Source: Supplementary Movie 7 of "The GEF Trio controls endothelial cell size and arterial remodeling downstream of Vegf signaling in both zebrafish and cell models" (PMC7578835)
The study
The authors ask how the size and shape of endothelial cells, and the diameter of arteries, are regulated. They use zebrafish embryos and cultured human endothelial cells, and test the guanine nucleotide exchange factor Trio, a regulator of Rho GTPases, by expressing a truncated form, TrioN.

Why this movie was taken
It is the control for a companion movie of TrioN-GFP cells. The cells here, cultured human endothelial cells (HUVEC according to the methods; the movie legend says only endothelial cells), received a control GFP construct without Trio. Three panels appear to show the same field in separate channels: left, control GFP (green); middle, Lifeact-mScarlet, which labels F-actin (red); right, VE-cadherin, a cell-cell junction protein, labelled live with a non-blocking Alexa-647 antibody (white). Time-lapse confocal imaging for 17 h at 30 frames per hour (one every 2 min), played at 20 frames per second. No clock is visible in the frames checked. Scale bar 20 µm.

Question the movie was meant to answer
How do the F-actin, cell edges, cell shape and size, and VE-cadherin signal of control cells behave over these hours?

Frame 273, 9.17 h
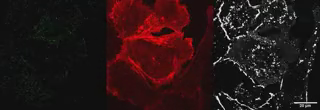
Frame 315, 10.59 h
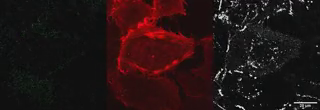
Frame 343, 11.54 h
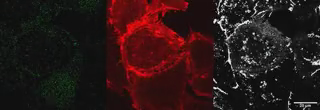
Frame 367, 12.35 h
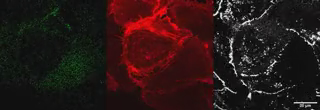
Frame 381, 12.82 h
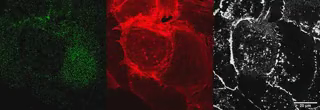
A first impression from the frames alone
One cell travels most of the way around the central cell, and two others pass in the same direction. Seen in frames: the control-GFP cell is at the central cell's lower-left flank at about 9-10.6 h, below it at 11.2-11.6 h, lower right at 12.35 h, right at 12.8 h, upper right at 13.6 h, above at 14-15 h and upper left by about 16 h. A weakly labelled cell takes the right-to-upper-right path just before it (10.6-12.1 h). The Lifeact-poor cell moves from below to the right flank after it (from about 14 h). The notes describe separate partner exchanges but not this shared direction. Inference: cells may be streaming or swirling past a central cell held on its opposite side, so partner exchange would be directed rather than random. The diffuse label fixes identity for only one of the three cells, and one episode cannot show a fixed handedness.

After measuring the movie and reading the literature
A neighbour cell circles, after first reversing
In one control culture of human vessel-lining cells, one neighbour slid clockwise under a central cell and then turned back and travelled about 250 degrees the other way, with one cell ahead and one behind moving in the same sense, so the sliding has no fixed direction.

Limits first. This is one event around one cell in the only control movie, so repetition cannot be tested; a direct test of open space as the steering cue came out largely against it.

What is seen. A human endothelial cell marked by diffuse GFP slides from the lower left of a central cell, underneath, up the right side and over the top: about 254 degrees counter-clockwise in 6.8 hours, with no step above 3 um. The value is 217-275 degrees for any reasonable fixed centre, and a median of 220 before the cell is clipped by the frame edge. The patch stays in one VE-cadherin outline, so the label does not pass between cells. One cell goes ahead of it (by eye) and one follows for about 90 degrees and then stops. So 3 of 3 followed neighbours share the sense, but only 1 of 3 goes most of the way round.

What was missed. The movement reverses. From about 6.5 to 9.7 h the same cell, judged from faint GFP inside one actin-weak body, moves clockwise from lower right to lower left, about 110 degrees. Identity in that phase is likely, not certain. Flow measured without GFP agrees: -4.3 um/h, then +3.9 and +6.6.

What it means. There is no fixed handedness. Late motion is one-sided, 9.7 um/h on the right and 1.3 on the left, so this is slip past part of a cell and not a vortex. I read it as ordinary transient streaming. The cause is untested. A gap at upper right was open by about 8.2 h while cells still moved away from it, and it had essentially closed by 12.3 h, before the fastest flow at 13-15 h. It may have drawn the leading cell but cannot account for the episode. No dividing cell was seen in the sampled frames. Chance alignment of three cells remains possible.

Comparison. In the single TrioN movie neighbours keep their places after about 7 h. But that field flowed earlier, faster than control at the same hours, and then packed, so density could explain its stillness.

In print. Supplementary Fig. 9h-j shows this field at 0, 1, 4.3 and 17 h and so skips the circling; the text and Figs 5-7 address protrusions, size and junctions. Swirling-like HUVEC trajectories on flat substrates are known (PMC9120158). What remains new is one identified cell followed round one neighbour, with one reversal: a new case of a known kind. Nuclear tracks over many wide fields, matched for density, would test whether TrioN holds neighbours in place.

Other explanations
(a) GFP fades in one cell and appears in another: tested, against (continuous centroid, one outline); <3%. (b) Stage drift or central-cell motion: tested, against (left side nearly still; fixed-centre sweep still 217-275 deg); <3%. (c) Persistent rotation with one handedness: against, CW phase and no matching flow on the left; about 5%. (d) Independent movers aligned by chance: only 3 cells in 1 field and the follower stops; against, PIV shows smooth co-movement over the right half, though neighbouring PIV windows are not independent; about 20%. (e) Vortex stirred by division (PMC4268690): no rounded mitotic cell seen in the red channel at every 5th frame, 150-505, but divisions outside the field cannot be excluded; about 3%. (f) Guidance along the actin-rich central cell as an obstacle: compatible with streaming, not separable here.

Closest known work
Nearest: PMC9120158 (opened, passages): HUVEC nuclei on flat control substrates move in all directions with swirling-like trajectories and local coordinated domains; confluent monolayers rearrange with cell-scale shear. Same: cell type, local coordination, shear, neighbour change. Left as new here: one identified cell followed around one neighbour with junctions labelled, and one reversal; a description, not a new behaviour. PMC4268690 (opened, passages): division-induced vortices in endothelial monolayers, ordered about 30 min after division; also says cells seem to navigate to empty spaces. Differs: trigger and time scale. PMC8475594 (opened, passages): HUVEC collective speed under oxygen changes; swirling mentioned as known. Abstracts only: PMC6119192 (junction-based lamellipodia in endothelial rearrangement), PMC9943890 (rotation of epithelial colonies), PMC10399470 (Trio and junction stability). Two targeted searches for one endothelial cell circling another found nothing; they cover titles and abstracts only.

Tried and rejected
Label handover. Drift, and dependence on the hand-marked centre. Repeated frames: none identical. Brightness flicker and the late rise of green affect intensity, not position. Fixed handedness and closed vortex. My own first idea, that open space guides the whole episode: demoted, since gap timing disagrees with flow before 9.7 h and after 12.3 h. Mitosis in the field: none seen. Follower positions before frame 400 discarded. Early TrioN flow counts against a simple 'TrioN cells do not flow' claim.

